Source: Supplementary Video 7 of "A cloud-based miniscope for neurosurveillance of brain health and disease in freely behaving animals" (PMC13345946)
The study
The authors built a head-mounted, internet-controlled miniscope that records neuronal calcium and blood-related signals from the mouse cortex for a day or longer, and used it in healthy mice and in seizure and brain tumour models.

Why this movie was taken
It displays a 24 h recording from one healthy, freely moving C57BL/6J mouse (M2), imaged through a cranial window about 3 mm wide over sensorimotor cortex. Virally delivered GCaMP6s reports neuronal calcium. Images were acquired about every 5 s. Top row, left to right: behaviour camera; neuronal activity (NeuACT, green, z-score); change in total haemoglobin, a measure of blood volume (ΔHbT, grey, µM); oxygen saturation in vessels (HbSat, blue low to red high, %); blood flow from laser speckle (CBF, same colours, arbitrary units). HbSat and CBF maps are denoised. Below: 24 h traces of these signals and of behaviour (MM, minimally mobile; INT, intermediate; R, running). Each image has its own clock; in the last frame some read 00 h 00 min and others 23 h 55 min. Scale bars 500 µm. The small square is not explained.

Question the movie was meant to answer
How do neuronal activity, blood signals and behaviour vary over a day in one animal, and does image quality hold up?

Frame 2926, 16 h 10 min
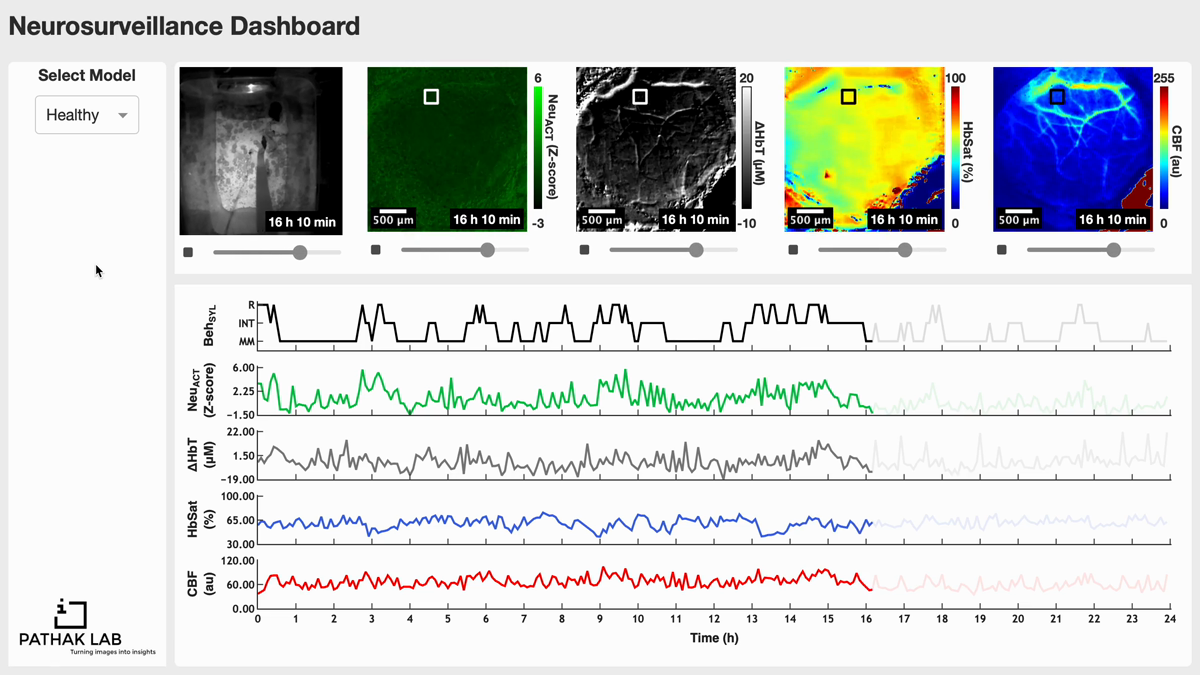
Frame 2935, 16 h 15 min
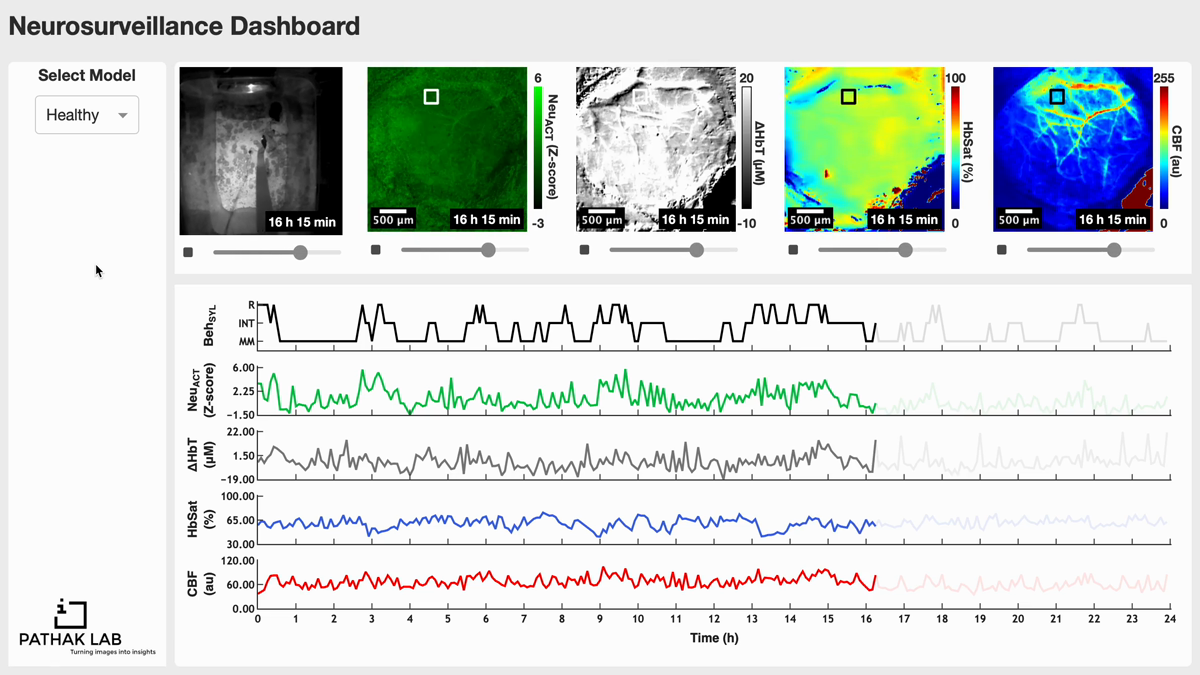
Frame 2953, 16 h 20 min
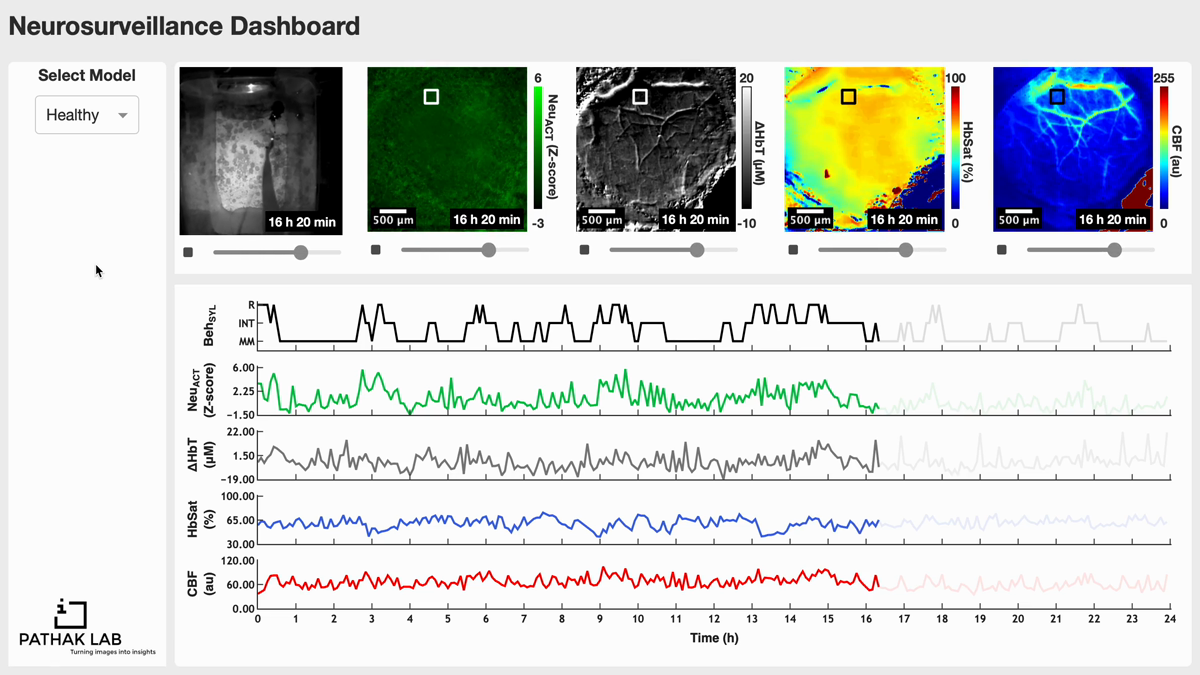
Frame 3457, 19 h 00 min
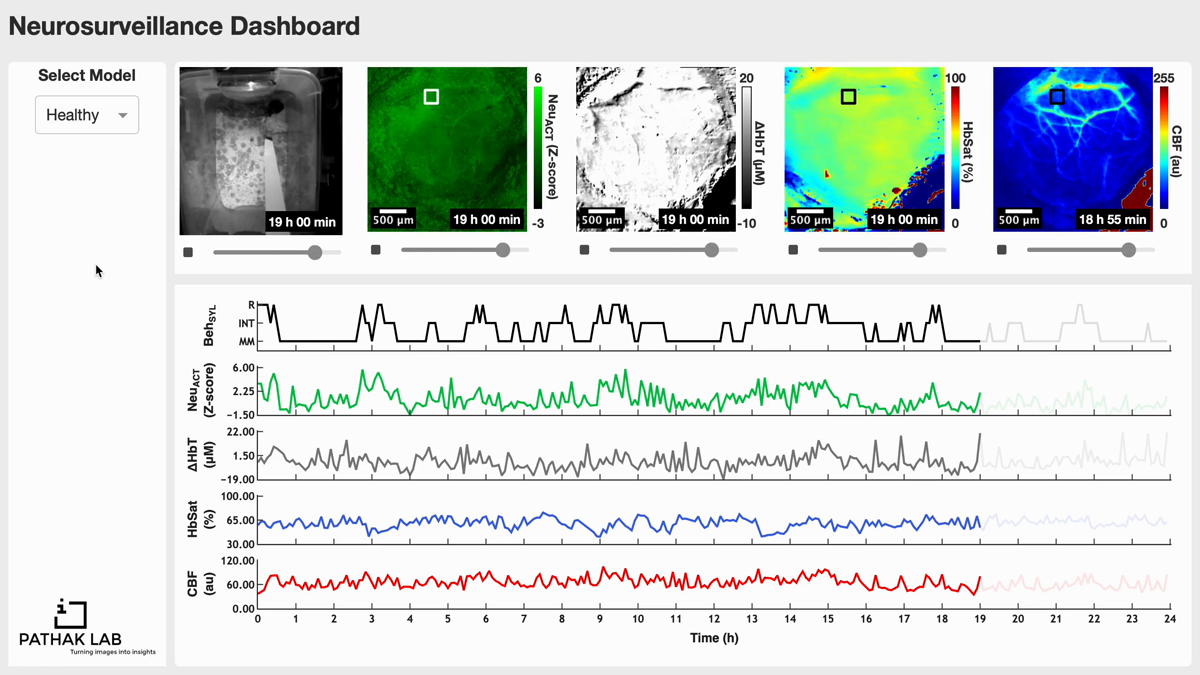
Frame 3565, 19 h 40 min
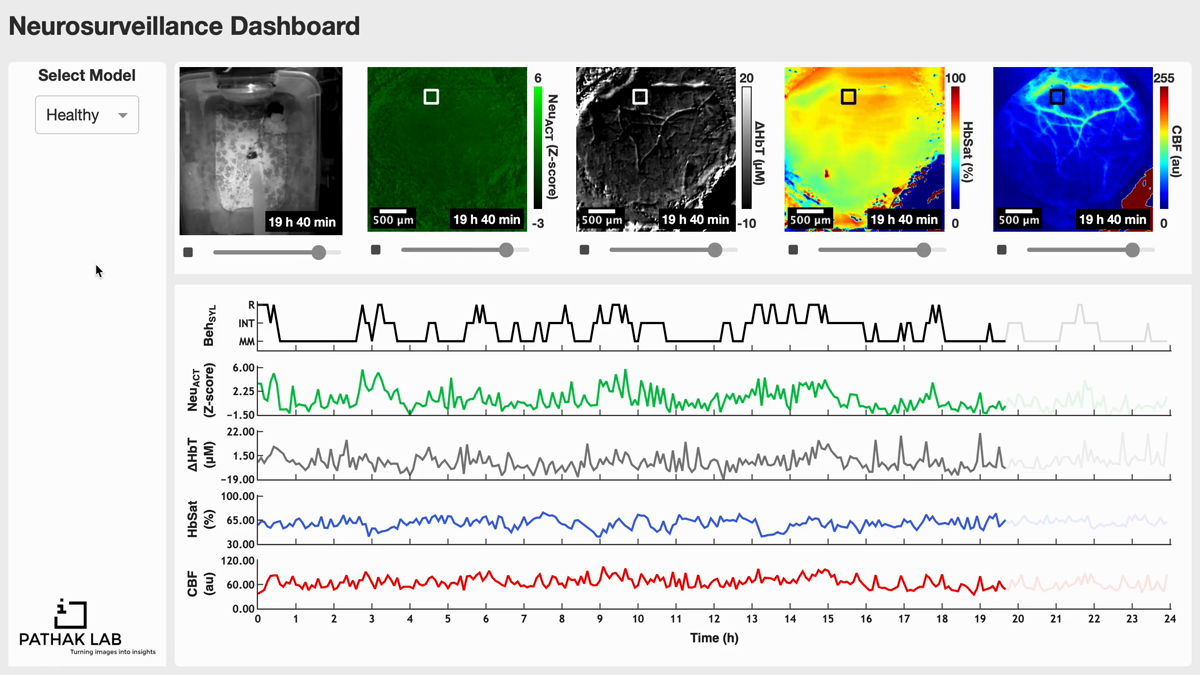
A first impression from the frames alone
Brief blood volume surges at rest or near rest recur about every 30-40 min late in the recording and become taller. Seen (traces and notes): surges occur at 16 h 15, 16 h 55 and 17 h 35 min (40 min apart), at 19 h 00 and 19 h 30 min, and at 22 h 45, 23 h 25 and 23 h 55 min. Several come with little calcium and collapse within 5-10 min. Earlier resting surges were nearer 20-25 min apart (1 h 35, 1 h 55, 2 h 20 min; 11 h 15, 11 h 35 min). Established: arterioles and blood volume swell strongly in sleeping mice (PMC7758068). Inference: these may be REM episodes or arousals riding on an ultradian cycle, perhaps with sleep pressure after the active stretch changing their size and spacing. Few events and 5 min samples make periodicity weak.

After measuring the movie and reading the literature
Resting blood surges real; late slowing unproven
In one mouse, brief blood-volume surges at or near rest are real and occur all day, not only late; whether the tall ones become rarer and slightly bigger late depends on which surges are counted, and sleep is a likely but untested cause.

No sleep stage was recorded and only one mouse was counted, so the cause and any daily rule are untested. What can be seen is this. The cortex repeatedly fills with blood at or near rest and then empties. All 8 peaks named by the reader are in the dashboard trace, and 6 of 8 are found within 5 min in the raw 530 nm film, which I infer is the same recording. All 16 strong resting events darkened the tissue, by a median 10% in optical density over the whole window, with no detectable shift; control pairs did not change. Speckle flow rose in all 16. These are not artefacts.

'At rest with little calcium' is only half right: 4 of 8 named peaks coincide with an INT sample, and calcium z was 1.3-2.0 in 3 of 8.

The late spacing is mixed. The dashboard shows one value per five minutes and reveals 17 of about 32 surges that I read from Fig. 1k, the paper's finer plot of the same day. With all of these counted, intervals have medians of 19.8 min early and 18.6 min late (p = 0.72, low power), and 3 of the 5 named late gaps contain another surge. Against me, two gaps stay empty, the fillers are smaller, and strong events alone are ~30-43 min apart late against 13-30 min early. That split was made after the fact and in film that misses short surges. So the surges are not special to the late period, and a slowing of the tall ones is neither shown nor excluded.

Growth is mostly baseline and display. Height above baseline does not follow time (rho = -0.13, p = 0.55), while resting volume drifts up and the grey scale clips. Yet 2 of 2 strong events in the last bout exceed all 14 earlier ones, by about 1% OD.

Sleep is the best guess. In one published close-up, volume, flow and oxygenation climb for about 90 s before a brief movement and collapse, as in mouse REM ending in waking. Irregular cycles, with longer REM followed by longer gaps, are known in mice. Against this, HbSat did not rise consistently here and some surges exceed 5 min. Short arousals remain a serious rival.

The paper plots the surges and says such events may reflect sleep or arousal. The nearest independent work, PMC7758068, shows the same kind of event with staging. Nothing firmly new remains.

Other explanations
1) Brief arousal, grooming or movement hyperaemia, ~25%. For: INT samples at 4 of 8 named peaks; calcium up in 3 of 8. Against: 4 of 8 have none; in the one close-up the rise precedes movement. The order needs 5 s data.
2) Real late change in spacing of tall surges (long REM followed by longer interval, or sleep pressure), ~20%. For: strong-event gaps ~30-43 min late v 13-30 early; 2 of 2 last strong events tallest. Against: post hoc threshold, no difference over all surges (p = 0.72), short gaps of 6-20 min at 18.5-21 h.
3) NREM slow vasomotion, ~10%: described in sleeping mice, smaller than the REM change.
4) Posture, cable or pressure effects on venous volume, ~5%: not excluded; flow rises in 16 of 16 strong events.
5) Motion, focus or illumination artefact, <3%: no detectable shift, clean control map.
6) Incipient seizure, ~1%: seizures in this mouse show huge calcium followed by vasoconstriction.

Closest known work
Nearest known, opened: PMC7758068 - head-fixed mice with electrophysiology; large HbT and arteriole rises in NREM and REM, slow REM ramp, rapid constriction on waking. Same kind of event; it has staging, this recording has none but is freely moving and 24 h.
PMC13345946 (source, opened) - same mouse and day; plots the surges and suggests sleep or arousal. What is left as new: only spacing and height over the day, which are not established here.
PMC9941497 (opened) - REM dilation exceeding locomotion, constriction on awakening; two-photon, head-fixed.
PMC13408869 (opened) - wide-field blood volume rises in REM and returns promptly on waking; head-fixed.
PMC8423363 (opened) - mouse REM timing, short and long cycles, longer REM followed by longer interval; no blood measure.
PMC6299136, PMC9705305 (abstracts only) - brain-wide REM hyperaemia in rodents, functional ultrasound.
PMC11922257 (abstract only) - tetherless cortical haemodynamic monitor in mice.

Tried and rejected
Hour-tick points in the a check traces are misread; the hour values were re-read and none of the Fig. 1k surges counted as unseen reaches 5 µM there. The 680 nm change was inconsistent in sign over 16 events and gave no support. My earlier statement that Video 6 matches the dashboard event for event was too strong (6 of 8 within 5 min, r = 0.72), and so was the claim that no movie supports lengthening. Fig. 1k times and heights are eye readings by someone who knew the claim; a few listed surges (4:31, 6:48, 17:36) sit at the start of INT bouts. Behaviour for Video 6 events comes from the coarse dashboard trace. Not run: shuffle test, diameters, staging, counting in Video 11.

